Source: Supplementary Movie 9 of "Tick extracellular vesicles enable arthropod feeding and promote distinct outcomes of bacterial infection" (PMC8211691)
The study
The authors collect extracellular vesicles (EVs, membrane-bound particles mostly below about 200 nm) released by tick cells and salivary glands, and test what they do to mammalian immune cells, tick feeding and bacterial infection.

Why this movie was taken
It is the live-imaging part of a test of how tick EVs behave with immune cells. The cells are macrophages grown from the bone marrow of C57BL/6J mice, kept at 37 °C and 5% CO2. Their plasma membrane is stained with CellMask Green (green). EVs from the Ixodes scapularis cell line ISE6 carry the lipid dye PKH26, a red dye shown here as orange; 25 µg were added after time 0. Cytochalasin D (5 µM), an inhibitor of actin polymerization, is present to block phagocytosis. One panel, both channels merged; each frame is a maximum-intensity projection of a confocal z-stack. Stacks were taken every 5 min for 2 h and played at 2 frames per second. No clock or scale bar is visible in the frames supplied. White ">" marks were added by the authors.

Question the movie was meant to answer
Do tick EVs interact with macrophages when phagocytosis is blocked, and if so where and when?

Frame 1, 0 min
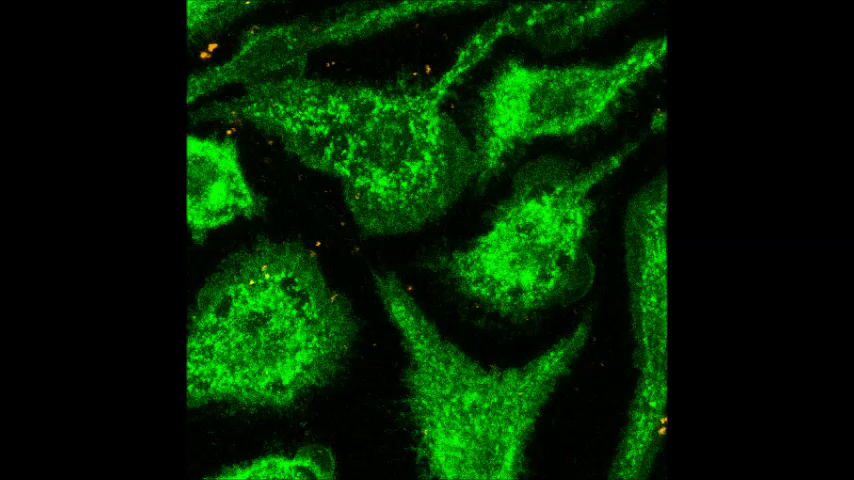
Bone-marrow-derived macrophages patrol with an actin-driven surface: they spread thin lamellae, extend processes and engulf particles by pushing membrane around them. Cytochalasin D caps actin filament ends and should disable that engulfment, leaving tick EVs with routes that need less actin, such as sticking to the surface, fusing with it, or entering through small endocytic pits. The experiment asks which contacts survive.

The macrophages are still well spread, with tapering processes and thin, faint margins around thicker cell bodies, so the drug has not collapsed their shape. Two of them, the cell at the lower edge and the middle cell above the forked one, carry a smooth, thin-walled bulge. These look like blebs, where internal pressure pushes membrane off a weakened cortex, a plausible early effect of the drug. CellMask marks more than the outline: the grainy signal across the cell bodies probably includes dye carried into internal membranes as well as folded surface membrane.

Sparse PKH26 puncta already lie between the cells, at some margins and over the large rounded macrophage, even though EVs are described as added after time 0. This frame may therefore follow addition, or some puncta may be dye particles. The larger ones are probably clusters, since single EVs are below the resolution limit. Because the z-stack is projected, puncta over a cell could be above, on or inside it; uptake is not established.

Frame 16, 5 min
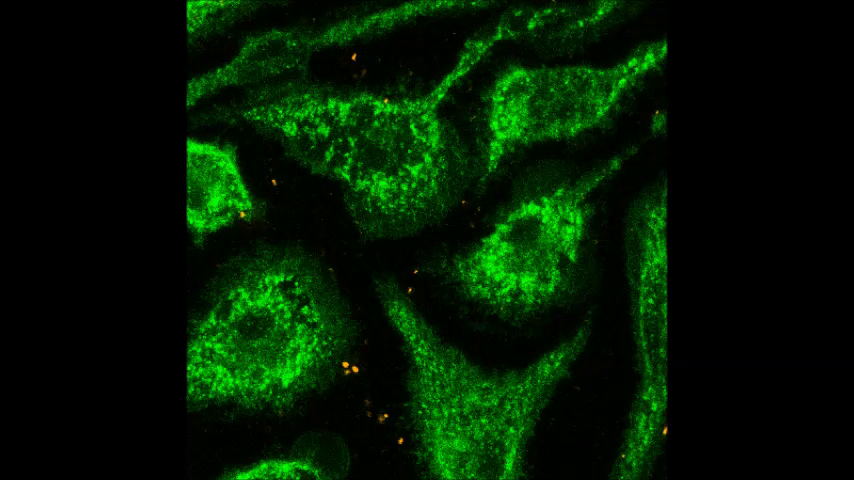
Most tick EV clusters are still moving through the medium rather than being held by macrophages. Nearly all PKH26 puncta lie in new places, and those over the large rounded macrophage are gone, so they were probably loosely attached or floating above it, though leaving the imaged depth would look the same. One small punctum near the process tip of the forked macrophage has stayed put and may be stuck to the cell or the dish. New puncta touch the edges of two other macrophages, but one time point cannot separate binding from passing contact.

The macrophages largely keep their outlines, as expected if actin-driven spreading is suppressed. The exception is a smooth, rounded bulge enlarging on the cell at the lower edge, possibly a bleb where drug-weakened cortex lets pressure push membrane outward. Dark nuclei now show within granular membrane in several cells at once, which suggests a focus shift rather than membrane reorganization.

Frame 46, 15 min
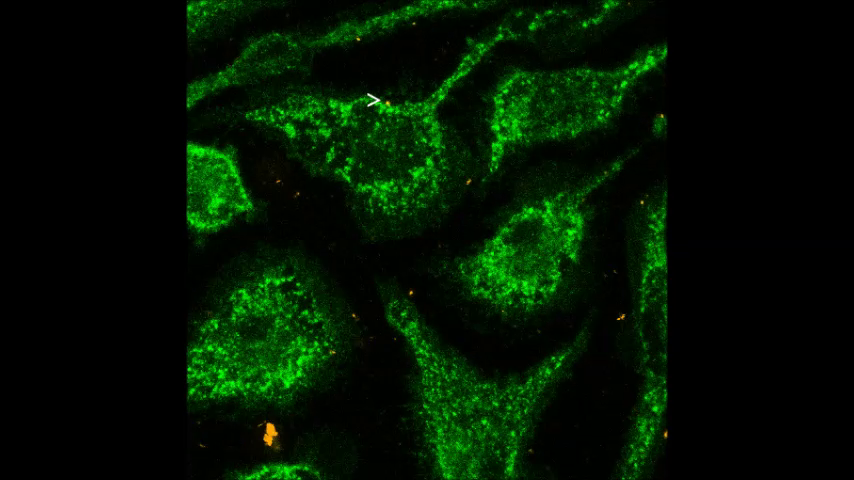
One tick EV cluster has now been held by a macrophage rather than just passing it. The author-marked PKH26 punctum at the upper edge of the broad, spread cell was there at 5 min and keeps its place relative to that margin through 15 min, while most free clusters relocate. This supports binding that survives cytochalasin D, probably adhesion to membrane lipids or receptors, but fusion or entry into a pit is not resolved. Contact does not guarantee retention: the punctum at the edge of the left-hand macrophage is gone by 10 min. The one by the forked cell's tip persists, though it could still be stuck to the dish.

A large PKH26 aggregate appears between two macrophages, probably settling clumped EVs or dye, with no clear cell contact.

The lower cell's bulge has not retracted: it is about half as wide again as at 0 min and still spreading slowly, while its CellMask thins to a faint, even film. Blebs normally stop within 10–30 s and are pulled back in 1–2 min once an actin cortex reforms inside them (PMC4632591), so a bulge growing for 15 min fits blocked actin assembly, although flattening onto the dish is also possible. By 10 min the forked cell's left arm swells into a rounded tip, and a dim lobe spreads from the lower part of the right-edge cell. CellMask looks more punctate in the cell bodies, possibly through endocytosis of the dye, although focus could contribute.

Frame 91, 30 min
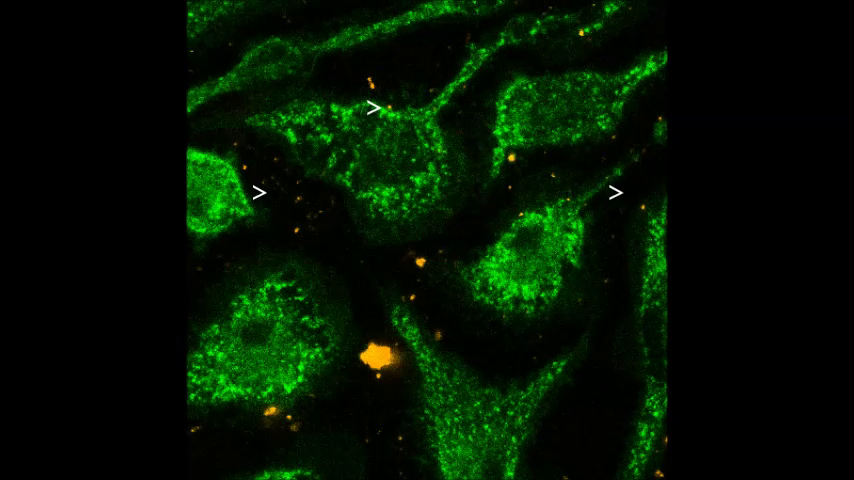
Macrophages are keeping a few tick EV clusters at their edges while many more PKH26 puncta settle around them, so under cytochalasin D these contacts look more like adhesion than capture. The punctum on the broad cell's upper edge has kept its place since 5 min, which strengthens the case for stable binding. Two newly marked sites also hold puncta that were there at 15 min. One lies over the thin margin at the upper end of the right-edge cell and is a second good candidate for binding. The other is in the gap beside the left-hand cell, where resolved puncta rise from about two to eleven between 15 and 30 min with no membrane visible beneath them, so the dish or an unseen lamella is catching them.

A much larger aggregate arrives beside the forked macrophage by 20 min and then shifts without being enclosed. The swollen tip of that cell's arm was there before the aggregate and has subsided by 30 min, so it was not a response to it. No cup forms, consistent with blocked phagocytosis, though the aggregate may simply not be attached. Smaller clumps now border other cells, too recently to call bound.

The lower cell's bulge keeps widening, to nearly twice its width at 0 min, and still does not retract. Entry into cells remains unproven.

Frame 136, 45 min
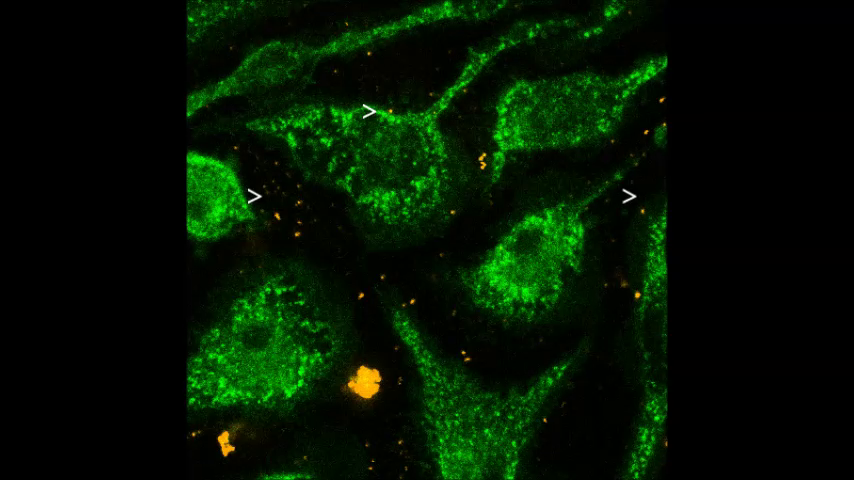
PKH26 material is becoming immobile on macrophages and in the gaps alike, while the larger clumps still touch or approach cells and leave. Roughly half of the resolved puncta now keep their place over five minutes, compared with few at the start. The broad cell's upper-edge punctum has lasted 40 min and the one on the right-edge cell's thin margin 30 min. A further punctum has sat on the broad cell's lower-right margin since 35 min, and faint ones now line the middle macrophage's thin process. In contrast, the clump below the large rounded macrophage drifts away, and the giant aggregate turns, comes close to the forked cell's arm, then retreats. Neither cell extends a cup or process toward them, as expected with actin assembly blocked.

Immobility alone is weak evidence of cell binding, since puncta in cell-free gaps are equally fixed and are probably stuck to the dish. The slow shift shared by cells and fixed puncta is stage drift. The marginal puncta show no inward movement or spread of PKH26 into membrane.

One weak PKH26 punctum also holds still over the middle macrophage's body, beside the nucleus, from about 35 min, together with a bright CellMask spot. It could be on top, beneath or in an endosome; the projection cannot decide.

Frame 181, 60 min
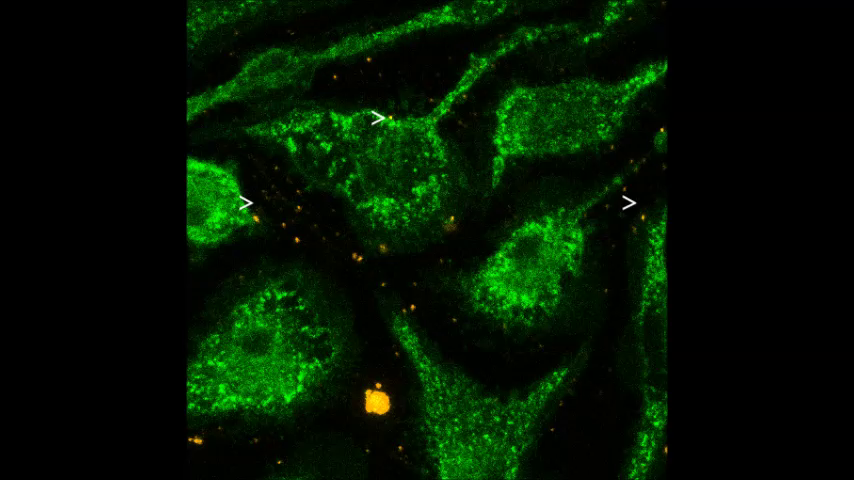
These macrophages keep several small EV contacts while larger clumps pass by, but the cell-free gaps keep puncta just as well, so retention is not clearly specific to cells. The PKH26 punctum on the broad cell's upper margin has now kept its place for 55 min, the one on its thin lower-right margin for 25 min, and the one on the right-edge cell's thin margin for 45 min. Faint puncta along the middle macrophage's thin process also stay. By contrast, clumps beside the upper-right and right-edge cells are gone by 50 min, and one that lands near the left-hand cell at 50 min is gone by 55. A large clump touches at fewer places for its drag and may simply be easier for medium flow to dislodge.

At 60 min, a punctum touches the left-hand macrophage's pointed tip, close to the author's mark. It is a fresh contact, distinct from the fixed gap puncta, and retention is untested.

The giant aggregate reorients and shifts by 50 min, then stops between cells, probably stuck to the dish. No neighbouring macrophage visibly reaches for it. The main outlines hold, and the lower cell's faint bulge has stopped spreading but remains out, as expected if no contractile cortex can be rebuilt inside it. Neither entry nor fusion is resolved.

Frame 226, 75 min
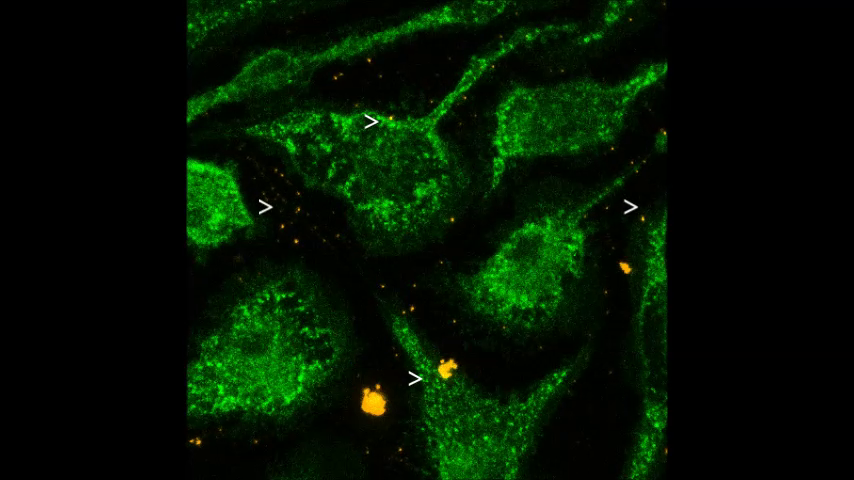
The forked macrophage now carries the largest EV-containing cluster yet seen on a cell, and it is holding it without visibly engulfing it. By 65 min a PKH26 aggregate lies over the base of one process. By 70 min it has turned and shifted to the margin between the two arms, and it stays there at 75 min. That sequence suggests loose landing followed by firmer attachment, probably through several contacts at once, though 5 min of stability is short. The membrane shows no cup and PKH26 does not spread into it, so surface adhesion under cytochalasin D fits better than uptake; projection still hides depth.

The contact at the left-hand macrophage's tip did not last: it is gone by 65 min. The broad cell still holds its upper-margin punctum, now for 70 min, and the one on its lower-right margin for 40 min; the right-edge cell has kept its marked punctum for 60 min. Retention therefore spans single small puncta and a large cluster.

Another clump has arrived beside the right-edge macrophage's thin margin by 70 min and is larger or more fully in focus at 75 min. It is not yet over the cell.

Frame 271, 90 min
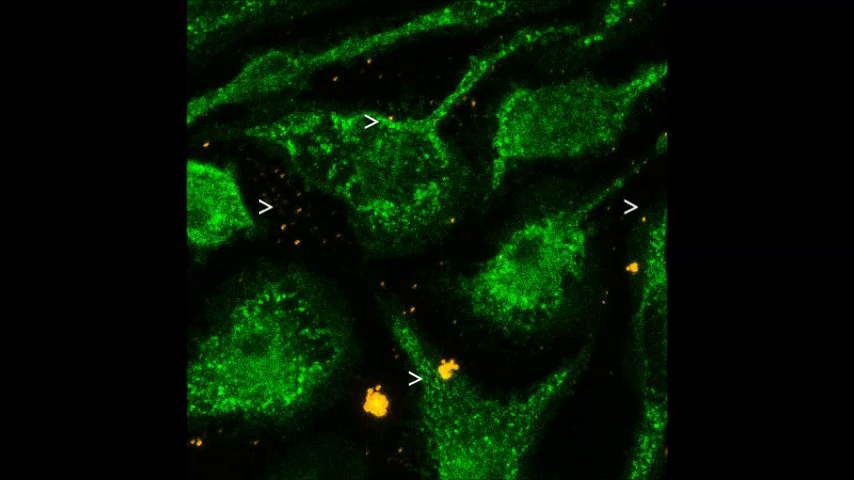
The forked macrophage's grip on its large EV-containing cluster now looks firm. The cluster has kept its place and orientation at the margin between the two arms since 70 min, where earlier it had turned and shifted. Many simultaneous contacts probably resist detachment, though the cluster could also be anchored partly to the dish beside the cell. After 20 min in this position no membrane cup has formed and PKH26 has not spread into the cell, so stable surface attachment without engulfment remains the best reading.

The broad cell likewise retains its upper-margin punctum, now for 85 min, and its lower-right one for 55 min; the right-edge cell has kept its marked punctum for 75 min.

Beside the right-edge macrophage, the mobile clump changes shape around 80 min, loses its outer pieces, and by 85 min overlaps that cell's thin margin, where it is still at 90 min. The margin itself has not advanced, so drift or settling explains the contact better than active capture, and five minutes is too short to call it bound. Main outlines barely change, consistent with continued actin inhibition. By now more than four in five resolved puncta stay put over five minutes, on cells and dish alike.

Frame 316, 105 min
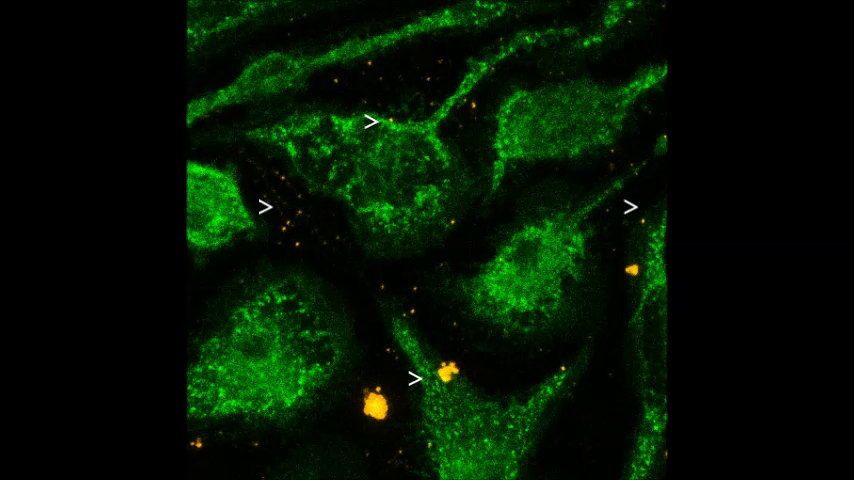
The macrophages' established EV contacts are now nearly static, as expected of adhesion that outlasts blocked actin assembly. The forked cell has held its large cluster between the arms for 35 min. The broad cell keeps its upper-margin punctum, now for 100 min, and its lower-right one for 70 min, and the right-edge cell its marked punctum for 90 min. Cup formation, inward transport and spread of PKH26 into the membrane are all still absent at these sites at this resolution, so binding remains better supported than uptake or fusion.

The clump near the right-edge macrophage has now stayed over the outer part of that cell's thin margin since 85 min. This makes it a fourth persistent contact with a macrophage, although a thin margin lies close to the dish and the clump could be anchored there too.

New contacts can still form late: by 105 min a PKH26 punctum appears on the far end of the forked cell's right arm, absent at 100 min. That arm did not visibly extend to meet it, so chance arrival from the medium is likely, and its retention is untested.

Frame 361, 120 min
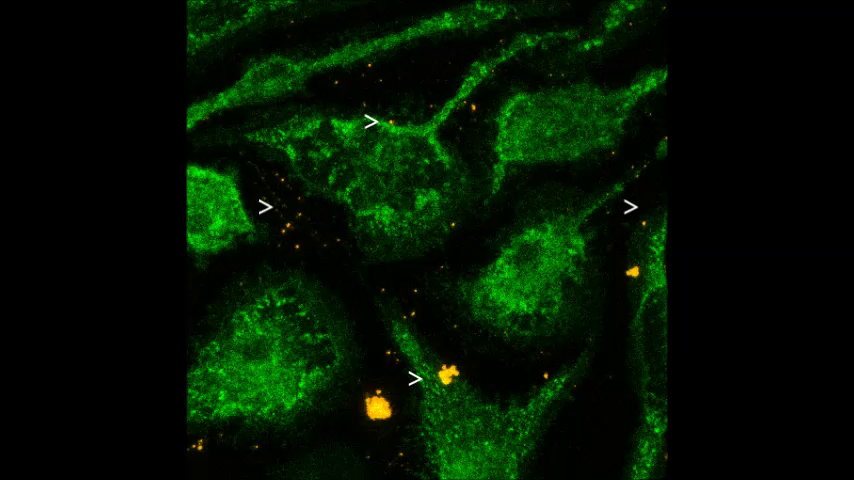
The macrophages end the two hours with both durable and fleeting EV contacts, so touching a cell is clearly not enough for retention. The late PKH26 punctum on the forked cell's right arm is gone by 110 min. Another small group appears over the thin upper part of the middle macrophage at 110 min and is lost by 115. These were probably weak contacts or particles floating above the cells. The punctum near the right arm at 120 min lies off its visible margin.

The forked cell has held its large cluster for 50 min. The broad cell retains its upper-margin punctum, now for 115 min, and its lower-right one for 85 min; the right-edge cell keeps its marked punctum, for 105 min, and the clump on its margin, for 35 min. Such persistence fits adhesion that does not need new actin assembly. No cup or visible PKH26 transfer accompanies these contacts, but nanoscale entry or fusion cannot be excluded. The weak punctum over the middle macrophage's body is still present at 115 min and too faint to follow at 120, which focus alone could explain.

The giant aggregate keeps its place while small pieces at its edge come and go, so it is anchored but may still be exchanging clumps with the medium. The lower cell's faint bulge is still out, with no sign of retraction.

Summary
Macrophages normally capture particles by pushing actin-supported membrane around them. With cytochalasin D present, these cells kept their main outlines for 2 h, and no cup or process visibly enclosed PKH26-labelled material. Their surface was not inert: the lower cell's bleb-like bulge nearly doubled in width by about 30 min and never retracted, a dim lobe spread from the right-edge cell at 10–20 min, and the forked cell's arm tip swelled at 10–25 min. The tick EV clusters sorted into transient visitors, clusters that stayed on dish or unseen lamellae in the gaps, and others that persisted at cell margins. The whole population became less mobile: almost no puncta kept their place at first, about half did by 45 min and more than four in five by 90 min. The broad macrophage kept an upper-margin punctum from 5 to 120 min and a lower-right one from 35 to 120 min; the right-edge cell kept one from 15 to 120 min. The giant aggregate arrived by 20 min, stopped between cells by 50 min and was never engulfed. The forked macrophage met a large cluster by 65 min; it shifted, then stayed between the arms from 70 to 120 min. Another clump settled over the right-edge cell's thin margin by 85 min and stayed. Other contacts failed, including those at the left-hand cell's tip (60 min, gone by 65) and the forked cell's right arm (105 min, gone by 110). This pattern fits surface adhesion that needs little new actin assembly. Receptor binding and nonspecific lipid stickiness are both possible mechanisms.

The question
Partly. Tick EV-containing material contacts macrophages under cytochalasin D, and some contacts last, mainly at cell margins. The best evidence is the broad cell's upper-margin punctum (from 5 min), the right-edge cell's marked punctum (from 15 min) and the forked cell's cluster (from 70 min). Fainter puncta also persist along the middle macrophage's thin process from about 40 min. Other contacts form throughout but may disappear within 5 min. Puncta in cell-free gaps are equally immobile, so dish attachment weakens the case for cell binding. Projection hides depth and single EVs are unresolved. PKH26 can also form dye particles that cells take up and that cannot be told from labelled EVs (PMC12087298). One weak punctum over the middle macrophage's body, about 35–115 min, could be on or in the cell. Fusion and entry were not shown but cannot be excluded. Without an untreated comparison, the movie cannot show which interactions the drug prevented.

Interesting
1. Small puncta build up in the gap beside the left-hand macrophage, mostly between 15 and 45 min (about 2 to 13) and then level off near 15–19, while few appear over cell bodies. The gap could carry unseen lamellae, membrane left by cells, or sticky matrix; focus near the dish could also bias detection. The pattern is fairly clear, its cause uncertain. Test with side views, matrix and membrane stains, and cell-free dishes.

2. The lower cell's bulge grows for tens of minutes and stays out for 2 h, whereas blebs are normally retracted within minutes by a rebuilt cortex (PMC4632591). Loss of cortex assembly under cytochalasin D is a likely cause; a lamella flattening on the dish is an alternative. Persistence is clear, mechanism is a guess. Test with an F-actin reporter, side views and drug washout.

3. CellMask becomes strongly granular by 10–15 min and then gradually smoother to 120 min. Its mean brightness is nearly flat after 15 min, which argues against simple bleaching unless the display was rescaled, so dye moving through internal membranes or focus drift are left. Confidence is low. Test with endosome markers, fixed focus, and dynamin inhibition or cooling.

4. Large clumps keep arriving late, at about 65 min on the forked cell and 70 min near the right-edge cell. EVs may continue aggregating in the medium, and many-point contact could then help clumps adhere. Late arrival is clear; ongoing aggregation is a guess, since clumps could also drift in. Test with particle sizing over time, dye-only controls and a protein-tagged EV marker.

